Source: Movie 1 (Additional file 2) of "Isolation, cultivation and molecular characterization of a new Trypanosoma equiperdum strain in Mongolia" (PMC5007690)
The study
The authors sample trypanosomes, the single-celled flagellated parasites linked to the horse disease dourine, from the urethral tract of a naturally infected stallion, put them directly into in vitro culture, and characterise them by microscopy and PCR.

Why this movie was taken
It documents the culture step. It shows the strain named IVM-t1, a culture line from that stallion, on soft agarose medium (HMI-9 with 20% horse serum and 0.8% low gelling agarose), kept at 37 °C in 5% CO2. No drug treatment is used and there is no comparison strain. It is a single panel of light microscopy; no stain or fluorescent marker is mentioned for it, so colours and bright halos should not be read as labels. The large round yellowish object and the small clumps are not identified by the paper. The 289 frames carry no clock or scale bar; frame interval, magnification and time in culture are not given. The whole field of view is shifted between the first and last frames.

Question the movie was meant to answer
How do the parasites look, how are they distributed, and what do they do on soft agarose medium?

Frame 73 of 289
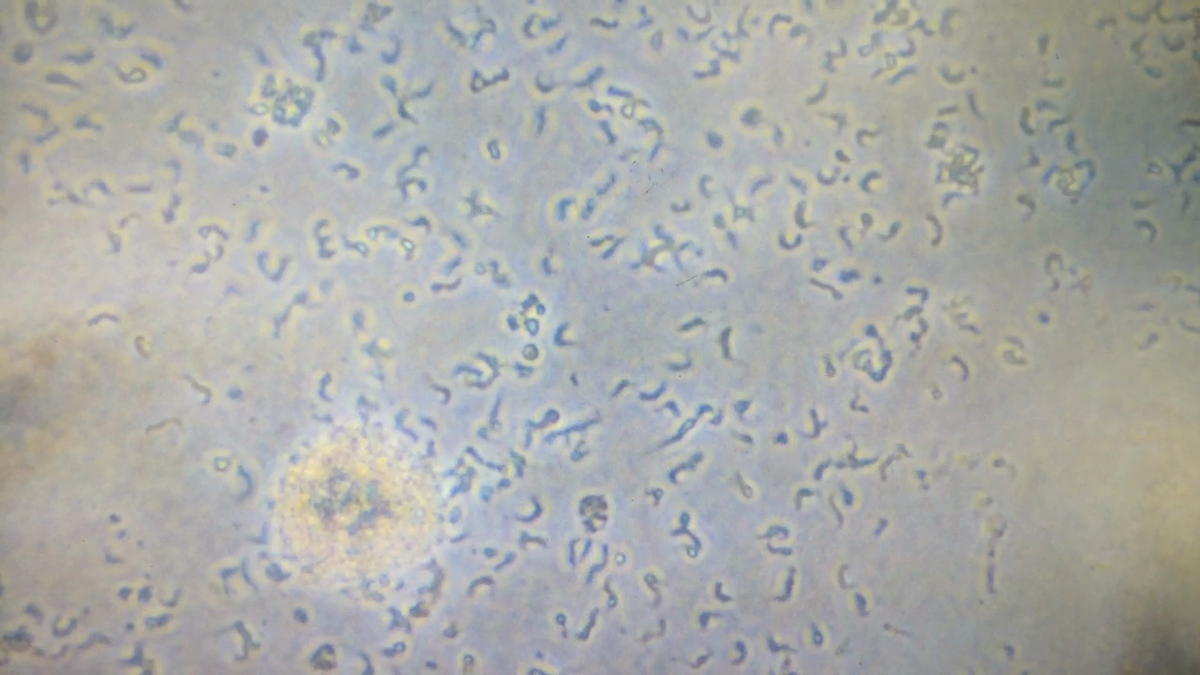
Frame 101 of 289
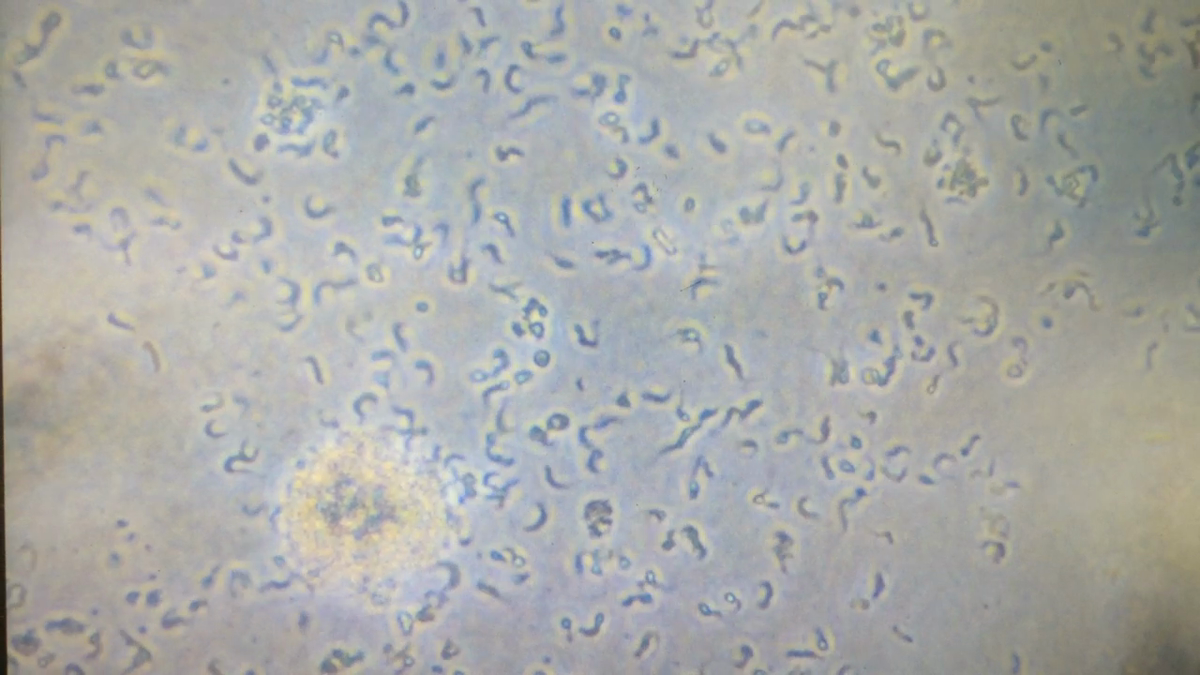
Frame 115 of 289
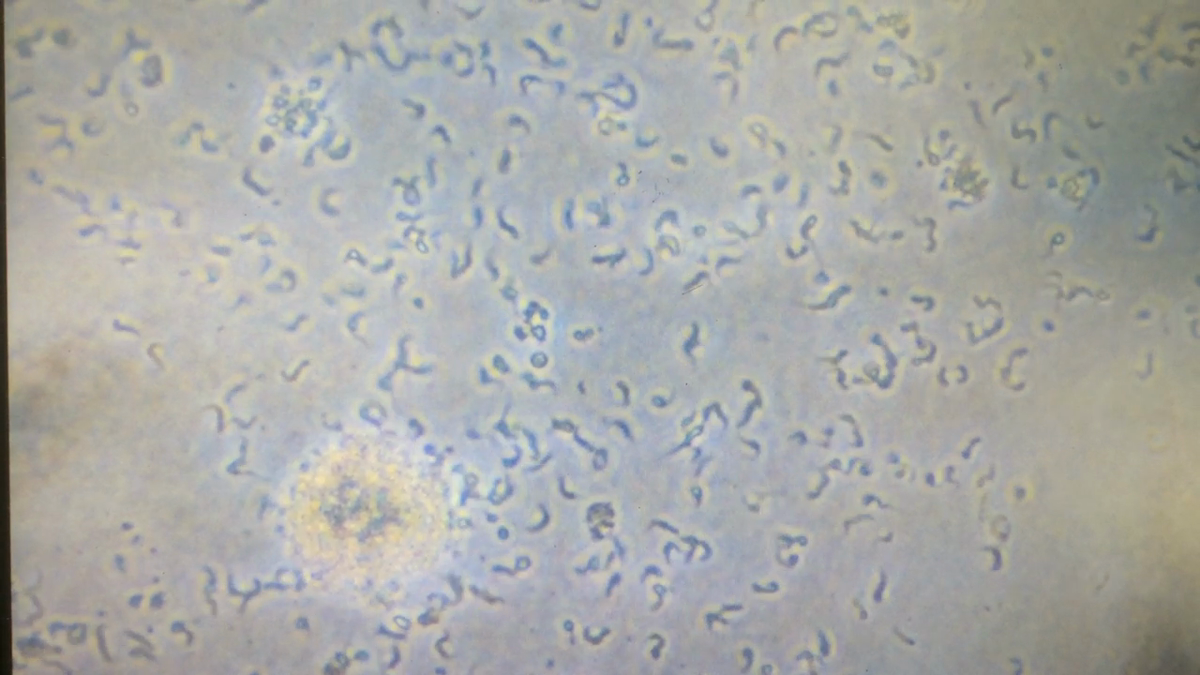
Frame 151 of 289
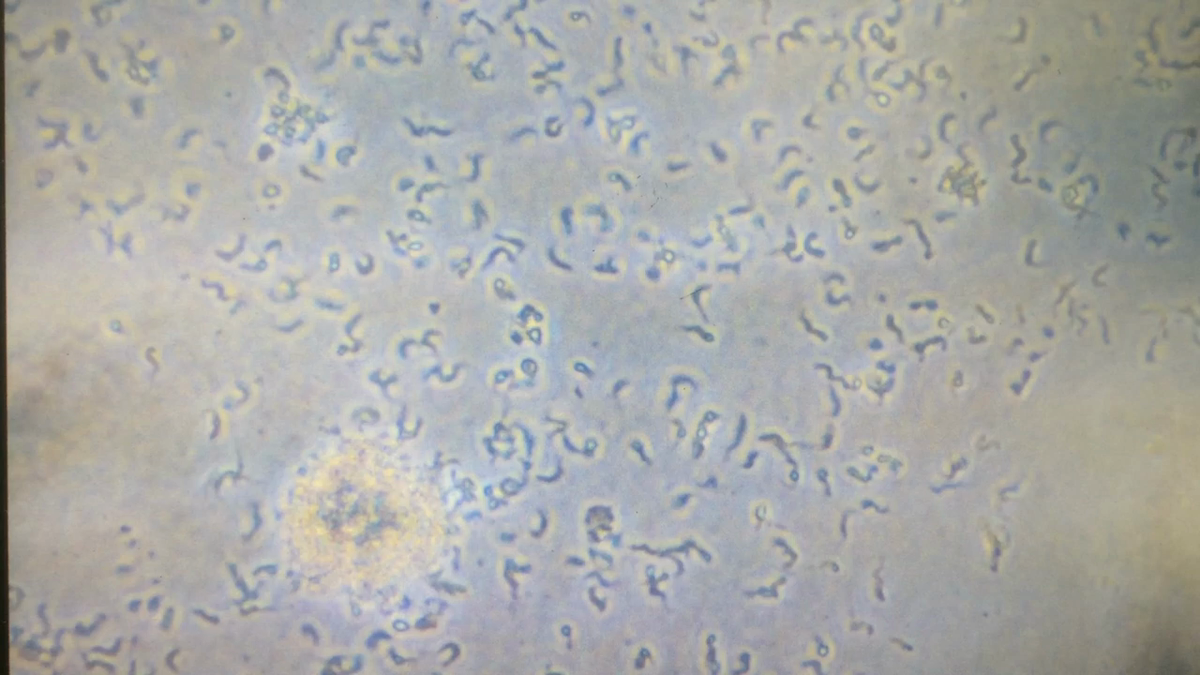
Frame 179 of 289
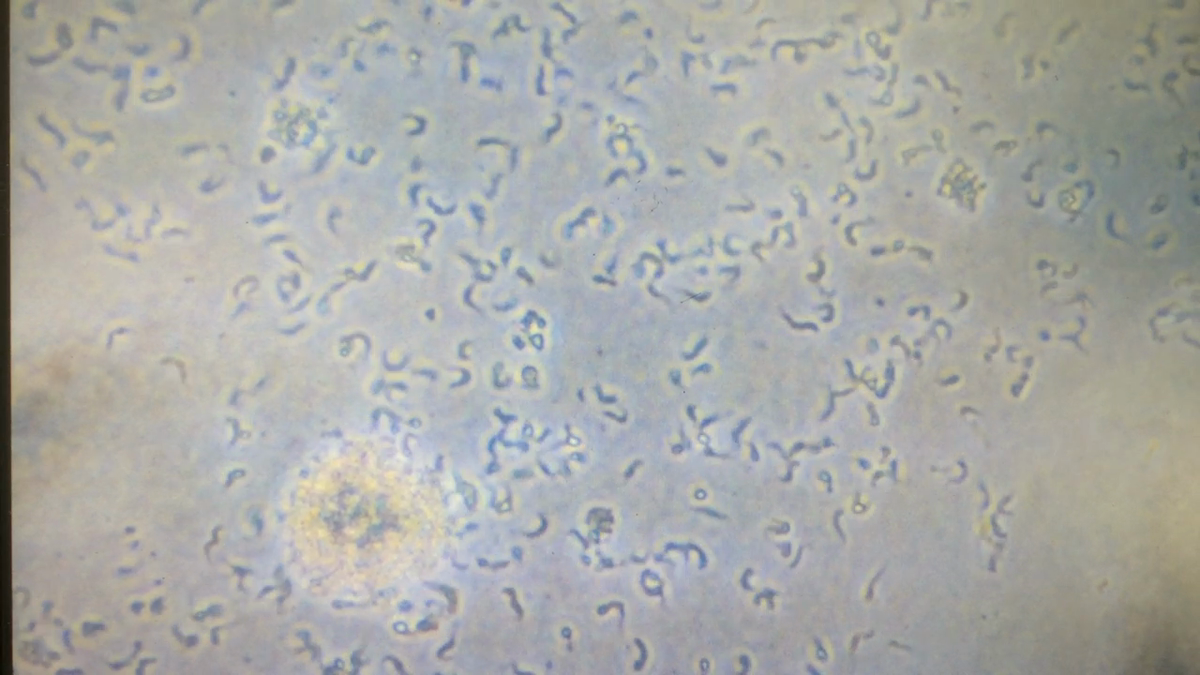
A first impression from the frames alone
One cell appears to back away from its neighbours, dwell for about 100 frames, then run back to them: trap-and-hop movement. Frames: up to about frame 50 a thin wavy cell lies at the edge of the small group beside the granular body. By frames 58-66 a thin cell of similar look sits more than half a body length away, toward open space. It bends there with little travel until about frame 165. From about 165-173 to 190 it moves steadily back toward the group, by roughly one to two body lengths. The run therefore starts earlier and goes farther than the notes say. Known: T. brucei can reverse its beat to back out of obstacles. Inference: low average travel may hide rare directed runs between long pauses, rather than every cell being uniformly held back. A switch between backing out and forward swimming would give this pattern.

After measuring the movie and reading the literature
One parasite paused, then hopped back once
The described trip joins at least two different parasites, but one neighbouring cell really does slip away from its group, stay put for about 80 frames and dart back one body length, and such pause-and-hop sequences are no commoner across the field than chance movement gives.

The claimed trip fails its own test: frame-by-frame following shows different cells before and after the move. Neither of the 2 cells followed at the best-matching site goes out at frames 50-66 and runs back at 165-190.

Trypanosomes are known to jiggle within about a body length between runs (PMC4752354), and T. brucei in narrow obstacles can reverse its beat and back out (PMC3499580). The first reader saw such a sequence in one T. equiperdum cell on soft agarose.

I removed stage drift with the large granular body, checked against a motionless ring-and-tail cell. About 3 of every 10 frames are repeats, so frame counts are not an even clock.

Cell B is at the group's edge at f50, moves half a body outward by f55, hovers, and leaves to the right by f98-107. Cell C was already in the open space. It left the group's edge at f20-37, stayed within about 18 by 15 pixels until f118-120, then returned about 35 pixels (one body length), mostly in f120-125. That jump exceeds all 1000 surrogates of C's own track, though C was chosen after seeing it. C makes no run at f165-190. Another cell, left of the large body, does, but it came out of a pair. Which cell the reader meant remains partly uncertain.

Is pause-and-hop a separate mode across the field? In 668 tracks, squared displacement grows almost linearly and successive moves share no direction. In 399 tracks there are 77 dwell-run-dwell events against 101 in phase-randomised ones, and 18 of 157 longer tracks make an excursion with return against 18.8. In 86 stretches without close neighbours there are 7 events against 9.9. The tests recover injected runs (191 of 192) and excursions (38 of 38), and find C. Against my reading, displacements are burstier than Gaussian even in isolated stretches (kurtosis 3.9 against 3.0), and the tracker loses some fast moves. A rare mode is not excluded.

Backing out followed by forward swimming is not established. C's group-facing end is thinner in 10 of 13 measured frames on the way out, but in 22 of 42 during the dwell and 2 of 5 on return. Cause and the role of agarose are untested.

The source paper says only that the parasites attach, move actively and invade the gel; its four figures and primer table hold no motility data. What remains new is one cell of T. equiperdum doing what related species do.

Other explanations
1. A separate trap-and-hop mode on agarose (about 15%). For: C's sharp f120-125 move, and heavy tails that persist in isolated stretches. Against: no excess of events or returns over surrogates, in all tracks or isolated ones. Limit: automated tracks break at contacts and fast moves (C's own broke between f118 and f120), so runs are undercounted.
2. Backing out, then forward swimming (about 20% for C). For: by eye the group-facing end sometimes looks thinner, and it is thinner in 10 of 13 measured frames at f14-37. Against: only 22 of 42 during the dwell and 2 of 5 during the return. Frame blending mimics a thin tip. Polarity is not established.
3. Stage drift or splice (below 3%). C moves about 35 px while the ring-and-tail cell beside it stays fixed, and the frame difference shows no jump.
4. Tethering of C to the ring-and-tail cell during the dwell (about 15%). They lie close; no persistent link was seen; not testable here.
5. The reader meant another cell (about 20%). Left and right sparse areas were viewed; the left runner fits the late run but not the dwell.

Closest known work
Nearest: PMC4752354 (opened at passages): T. brucei, T. evansi and others in blood are persistent, tumbling or intermediate swimmers; intermediates have tumbling phases of 2 s or more inside a 25 um circle between runs, and cells can reverse. Same: dwell within about a body length, then a run. Differs: species, blood films rather than agarose, 500 fps. Left as new: only one cell (C) of T. equiperdum on agarose.
PMC3499580 (opened at passages): T. brucei reverses its beat and swims backward in narrow pillars, collagen or methylcellulose, proposed as trap escape; this is the claimed mechanism.
PMC3358310 (opened at passages): two-state run-and-tumble model from 3D tracks of T. brucei.
PMC6502825 (search result only): hopping and trapping of E. coli in porous media.
PMC2813273 (search result only): group movement of insect-form T. brucei on agarose, not single-cell hops.

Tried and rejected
Granule and upper-left clump as drift anchors: template matching jumped, so the large body was used, with the ring-and-tail cell as check. Strict overlap tracker: only 58 tracks of 100 or more frames, replaced by gated assignment on distinct frames. Step shuffling as the only null: removes short-lag anticorrelation, so phase-randomised and block-shuffled nulls were added. Event gallery: some automatic 'runs' look like contacts or identity swaps, hence the isolated-stretch test. End-width test of polarity: inconclusive. Speed in um/s, and comparison with liquid or other agarose strengths: cannot be run (no scale, clock or second movie).

